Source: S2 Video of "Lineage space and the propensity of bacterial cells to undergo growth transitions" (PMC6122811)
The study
The authors follow single E. coli cells and their descendants by time-lapse microscopy, and build computer simulations of dividing cells, to ask how growth rate and growth arrest relate to a cell's family history (lineage).

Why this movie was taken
It is the glucose condition, filmed for comparison with a colony in high lactose (50 mg/ml), a sugar level that can be toxic to this strain. The cells are E. coli B REL606 lacI− PlacO1-GFP, which make GFP constitutively (green). They sit in a microfluidic plate at a constant flow of minimal medium with 2 mg/ml glucose as the only carbon source. Brightfield and green fluorescence were recorded with a 60x air objective, one frame every 5 min; the view is a single cropped panel. White dots and thin red lines are drawn on the cells; the caption says only that cells are tracked and measured, so these are presumably the tracking and length marks. The printed number is minutes after the first frame (0 to 435). No scale bar is given.

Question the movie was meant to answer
How do the individual cells of one microcolony grow and divide over time in glucose, and how alike are related cells in growth and fluorescence?

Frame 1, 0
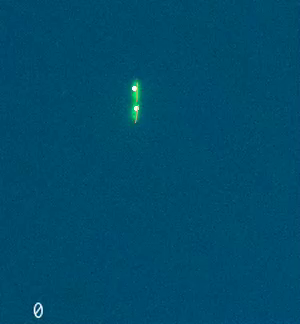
Two E. coli rods lie end to end and found this microcolony; they are probably sisters from a recent division, still touching at the poles that septum formation gave them. The tracking marks count them as two cells, although the GFP signal runs almost unbroken between them, so the frame cannot show whether the septum has fully separated.

Each rod grows by inserting new peptidoglycan along its side walls while copying and segregating its chromosome. An FtsZ ring at midcell then directs the septum that splits it into two cells of similar length. Glucose enters mainly through the phosphotransferase system and feeds glycolysis, supplying both energy and carbon, and constant flow should keep it replenished. With no LacI to repress PlacO1, GFP is made continuously. Because GFP is stable, its brightness reflects synthesis balanced against dilution by growth, and daughters inherit their mother's pool, so relatives should start out alike.

The experiment asks how far that likeness extends to growth, and whether any lineage slows or arrests without the stress of high lactose. At this point both cells are intact and express GFP at roughly similar levels, which shows they have been making protein. A single frame cannot yet give their growth rate.

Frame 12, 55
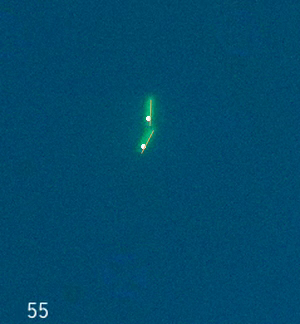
Both founders are elongating without dividing: each rod is roughly a third to a half longer than at the start, by the length marks, and the count is still two. If that pace is steady, doubling would take very roughly 100 to 140 min. That is slow for E. coli on glucose (about 53 min in another minimal glucose medium at 37 °C, PMC6890467), so the cells may still be adapting to the chamber, though the estimate is rough. The shorter founder seems to have caught up, leaving the two nearly equal in length.

The septum question is now largely settled: a dim gap opened between the rods, and the lower cell then swung into a bend at the junction, as separated cells can. Probably the elongating cells push on each other at their new poles, and the weakly joined pair buckles.

GFP signal first rises a little in both cells, to about 35 to 40 min, then drops by roughly a third by 45 to 50 min. As it dims the glow also widens, and the light summed over both cells hardly changes. That is what defocus does, so the drop is not evidence that expression stopped, and dilution by growth would be slower.

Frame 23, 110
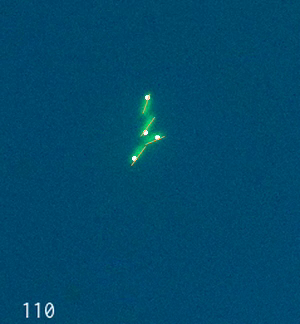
Each founder has divided once, making four cells in two sister pairs. The upper founder's daughters are counted separately by 75 min and the lower founder's by 80 min, so the two relatives divided within about 5 to 10 min of each other, each near midcell. That near-synchrony fits recent sisters inheriting similar sizes and cell-cycle states.

Growth has quickened: summed length, by the marks, rises about two thirds in 55 min, a doubling time of roughly 75 min. That revises my slower estimate and fits recovery from an initial lag. The uppermost daughter seems to lengthen least since division, but the noisy marks cannot yet establish that as a lineage difference.

Both pairs then bend at their new poles, probably because elongating sisters push against each other and the chamber surfaces while their septal link loosens. The chain becomes a zigzag, the start of side-by-side packing.

GFP signal brightens again in all four cells, supporting focus or illumination as a contributor to the earlier dip.

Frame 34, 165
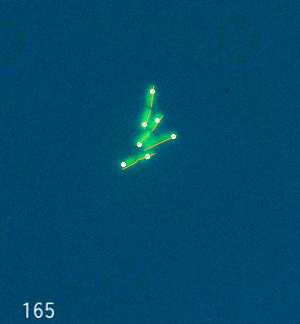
Growth now looks steady while division timing starts to spread. Three of the four cells have divided, making seven. The upper founder's daughters split first, the uppermost by 145 min and its sister by 150. In the lower founder's pair, the lowermost cell is counted as two by 160, while its sister is still one long rod at 165. Division order thus follows ancestry, but sisters already differ by at least 5 min.

The undivided cell is not arrested: it has lengthened by roughly two thirds and is nearly as long as each new daughter pair combined. Its septum is probably just late. Summed length again rises about two thirds, a doubling time near 75 min, so the early lag seems over. The uppermost cell nearly doubled before and through its division, so my hint that it was lagging was wrong.

The lower cells swing toward parallel as they elongate, probably because neighbours push on one another. GFP stays similar across all seven, consistent with continued synthesis offsetting dilution.

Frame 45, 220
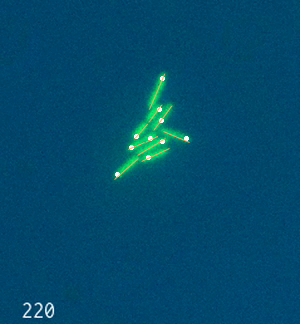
Balanced growth continues while sisters drift out of step in division. The long rod I called late is two cells by 170 min, so its septum trailed its sister's by about 10 min and it was not arrested. In the upper founder's line, one cell of each sister pair then divides: the inner daughter of the uppermost pair by 210 and its cousin by 220, about 65 and 70 min after birth. That makes ten cells. The cousin's two daughters are short for newborns.

The uppermost cell remains undivided yet is nearly as long as its sister's two daughters combined. Septum timing, rather than elongation, probably accounts for most of that gap. Summed length rises about three quarters, a doubling time near 65–70 min, with no lineage stalled.

The late rod's outer daughter swings out around the new pole, while the inner cells slide into nearly parallel rows, probably pushed by elongating neighbours. GFP remains similar among cells; the added glow where they crowd is probably overlapping light, not higher expression.

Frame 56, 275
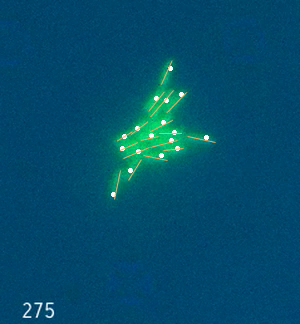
The colony completes its third round of division, and one cell begins a fourth. The uppermost cell divides by 230 min, about 20 min after its sister, so its cycle was about 85 min rather than 65. It was late, not arrested. One of its cousins also divides by 230, after about 80 min, and the lower founder's four cells divide by 230 to 235 min, giving 16 cells, all third-generation. An inner cell of the upper founder's line, born near 210, then splits by 265 after only about 55 min, making 17. Cycle lengths thus vary among close relatives.

Summed length rises about 60%, a doubling time near 75–80 min, not clearly different from before given the noisy marks. The two short cells born at 220 now lie in the interior and gain only about a fifth in 50 min by their marks, so they may be growing slowly.

The uppermost cell's inner daughter slides alongside its neighbours, while the lowest pair bends at its new poles, probably as elongating rods relieve end-on pressure by buckling and packing sideways.

GFP signal turns diffuse from about 265, and cells at the tips dim; with edges blurring together, focus drift is likelier than lost expression.

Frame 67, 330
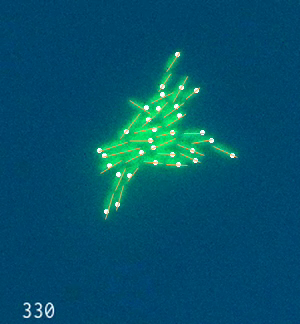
The colony goes through most of its fourth round of division as a partly synchronized wave, rising from 17 to 31 cells. Most of the splits fall between about 285 and 310 min, so the founders' shared cycle phase has blurred but not disappeared. The uppermost cell is late again, dividing by 315, about 85 min after birth, much like its mother. That may be inherited timing, but two cycles cannot exclude chance.

Two cells have not yet made their fourth-round division, and they are sisters: the short interior pair born at 220. At 110 min old, one is a long rod on the left flank that looks near septation; the other, in the centre, is still only about two thirds as long. Meanwhile an upper cell splits at 330, probably a fifth-round division only 45 min after its birth.

Summed length rises about three quarters, a doubling time near 65–70 min. Crowding has not visibly slowed the colony as a whole, but this one pair is growing well below that pace, by its marks.

The lowest pair slides side by side before dividing, and a newborn on the upper-left edge pivots outward at its new pole, probably because growing neighbours push the free edges. GFP sharpens and brightens throughout, supporting focus drift as the earlier cause of dimming.

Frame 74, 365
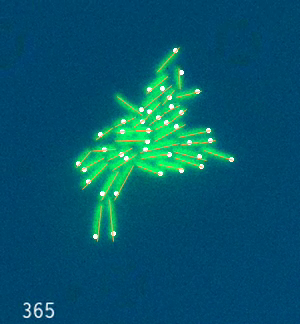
The colony nearly finishes its fourth round and moves into its fifth, with division timing now broadly spread. Counts rise from 31 to 39 through eight scattered splits. The long left-flank rod divides by 335 min, about 115 min after birth. Its sister in the centre is the one cell of its generation still undivided at 365, about 145 min old by the marks. It has lengthened by roughly 40% since 330, so it is slow rather than arrested. The cause is not visible; small birth size, local crowding or inherited damage are all possible.

The other splits are probably fifth-round divisions. The other long left-flank rod divides by 350 and its sister by 355, both some 85 to 90 min after a birth that closed an unusually short cycle. Other dividing cells are about 60 to 70 min old.

Undivided cells are elongating too. The lowest pair lengthens by roughly half and the uppermost cell at least as much, so they are probably approaching septation. Summed length rises about 40%, again a doubling time near 70–75 min.

Newborns at the edge relieve pressure by pivoting: an upper-right daughter swings upright after its split by 350 min, and the outermost left daughter kinks away from its sister. The lowest pair is pushed outward, probably by elongating cells behind it. GFP remains similar across lineages, consistent with synthesis keeping pace with dilution.

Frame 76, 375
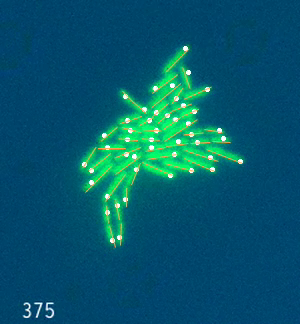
The fifth round of division speeds up, taking the colony from 39 to 46 cells. One long central rod splits by 370 min, and six more cells are counted as divided by 375. The central rod is the slow sister born near 220, so its division after about 150 min closes the fourth round, and shows it was late, not arrested. Septation reaches the lower tip, upper-left spur, centre and right flank, so the timing is no longer confined to one branch.

Both lowest cells divide within the same 5 min, confirming that they were elongating toward septation rather than arresting. One of the two cells just behind them also divides, while the other remains a single long rod. These four probably descend from the two lowest cells of the previous generation, so close relatives are still loosely synchronized. The uppermost cell is also undivided but only about 60 min old, so it is not yet overdue.

The lowest daughters bow at their new poles and their outer tips draw together, probably as growth loads the freshly formed junctions. Ten minutes is too short for a reliable growth rate from these marks, and GFP stays similar across dividing and undivided cells.

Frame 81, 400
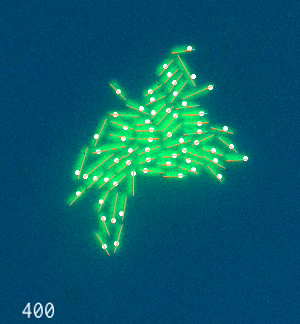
The colony nearly completes its fifth round of division, rising from 46 to 60 cells. Eight of the fourteen splits come within one 5 min step, by 380, in the upper spur, the lower-left cells, the centre and the right side; the rest follow from 385 to 395, mostly along the right flank and lower right edge, and none by 400. The uppermost cell and its sister both divide by 380, about 65 min after birth. That breaks its lineage's run of long cycles, so my suggestion of inherited lateness is weakened, and these sisters kept step. The long rod behind the lower tip also splits by 380, within 5 min of its three close relatives, strengthening the case for local synchrony.

Several left-flank and upper-right rods remain undivided but have lengthened markedly, so they look near septation rather than arrested. Summed length rises about 30%, a doubling time of roughly 65–70 min.

The uppermost daughter swings nearly crosswise by 395, while new right-flank daughters splay apart. Elongation probably buckles these young junctions where the free edge offers little resistance. GFP stays similar across lineages.

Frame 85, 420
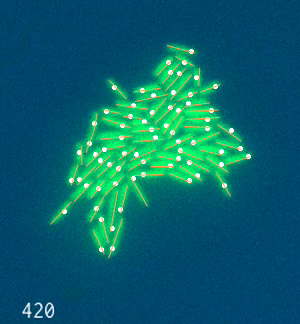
The colony slows its rate of splitting, though not its growth, as the fifth-round wave ends: only eight divisions take it from 60 to 68 cells. Four come by 410 min, including the long upper-right rods and two on the left flank. After a pause at 64, four more come by 420, three on the left side and one in the centre. Most of these cells were already long at 400, so they were late rather than arrested. The central split may begin the sixth round, but its birth time is uncertain.

Cells born in the recent burst are mostly elongating between divisions. The uppermost cell lengthens by roughly a fifth, and the rod in the lower notch by more. Neither marks an arrested lineage.

Growth also turns free-edge cells: the notch rod swings outward and the new upper-right daughters fold at their junction, while interior neighbours stay in aligned blocks, probably because they confine one another. GFP remains similar across lineages.

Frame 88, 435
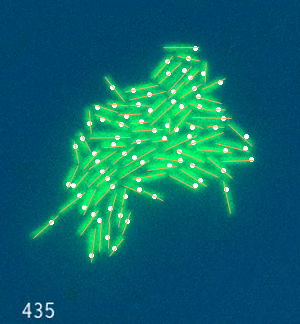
The colony opens its sixth round of division while later cells keep elongating, rising from 68 to about 78 cells. No new splits appear by 425 min. About five follow by 430, at the lower tip, left flank, centre and right flank, and five more by 435. The two long rods behind the lower tip and its right-hand cell split within about 5 min of each other, 55 to 60 min after birth, so that local synchrony probably persists into another generation.

The fifth round is not quite over. Of the two daughters of the slow central rod, one divides by 430, about 60 min after birth, while the other is an extra-long rod still whole at 435. Both have roughly doubled in length since 370, so their mother's slow growth was not passed on.

The notch rod first swings up toward the row above, then divides. The lower-left tip cells turn more nearly parallel, and a left-edge pair kinks at its junction, probably because growth pushes cells with free sides.

The uppermost cell, about 55 min old, lengthens by roughly a fifth without dividing, so it is not arrested. From two cells to 78 is about 5.3 doublings, averaging some 80 min including the lag. No lineage visibly arrests in glucose, and GFP stays broadly similar among relatives.

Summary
Each E. coli rod turns glucose into new cell mass, lengthens along its side walls, and divides near midcell. GFP made from the unrepressed promoter is diluted by growth and shared between daughters. Two end-to-end founders elongate slowly for about an hour, then divide within 5 to 10 min of each other (75–80 min). Growth then holds at a doubling time of roughly 65–80 min by the length marks. Counts reach 7 at 160 min, 16 by 235, 31 at 330, 46 at 375, 60 at 395 and about 78 at 435. Division begins as near-synchronous rounds that spread and overlap. Sisters usually drift apart by 0 to 20 min, but one interior pair takes about 115 and 150 min. Cells that seemed overdue kept elongating, and those I could follow later divided. Growth also shapes the colony: fresh junctions buckle, interior rods pack into aligned blocks, and edge cells pivot outward. GFP dips twice in all cells as their edges blur, which focus explains, and isolated tip cells end near their starting level.

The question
The movie answers the growth part fairly clearly and the likeness part only partly. The rise from two cells to about 78, about 5.3 doublings in 435 min, shows sustained growth and division, with no visible arrest in glucose (frames at 0, 165, 330 and 435 min), though one pair ran well below the colony's pace. Close relatives often divide close together: the founders at 75–80 min, the uppermost cell and its sister at 380, and four relatives at the lower tip by 375–380. Slow cycles can also be shared: the interior pair were both late, and the two cells born at 265 both took 85–90 min. Yet sisters usually differ by up to 20 min, and the slow pair by 35. GFP looks alike among relatives, but also across the whole colony, so inherited similarity cannot be separated from uniform expression. Overlapping glow and focus changes limit that comparison. Lineage correlations need the tracked measurements. In the companion high-lactose movie a colony takes far longer to reach a similar size.

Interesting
First, two sisters born at 220 min, short at birth and soon enclosed by neighbours, divided only at 335 and 370, against about 55 to 85 min for most others. Their marks lengthened slowly, yet the later one's daughters grew at a normal pace. A small cell must add more length relative to its size under adder control (PMC6890467), but slow elongation suggests something more, such as crowding or damage. I am fairly sure of the long cycles, less so of the elongation rate, because focus was poor from 265 to 300. The uppermost lineage, which probably keeps one founder's old pole, took about 85 and 85 min, then 65. Old-pole daughters grow more slowly in other work (PMC6137065), but chance fits here. Following pole age, birth length and position across many colonies would separate these.

Second, both founders elongated slowly for about 55 min before speeding up. This could be adaptation to the medium or recovery from loading. I am moderately sure of the lag, not its cause. Preconditioning cells in the same glucose medium, or varying the wait after loading, would separate these.

Third, the colony grows as ragged arms, and single rods stand out at 435 min. Repeated bending at new poles suggests that growth pressure and junction strength set this shape. The bending is clear; the mechanics are a guess. Changing chamber height or surface adhesion, or using mutants slow to separate daughters, would test it.

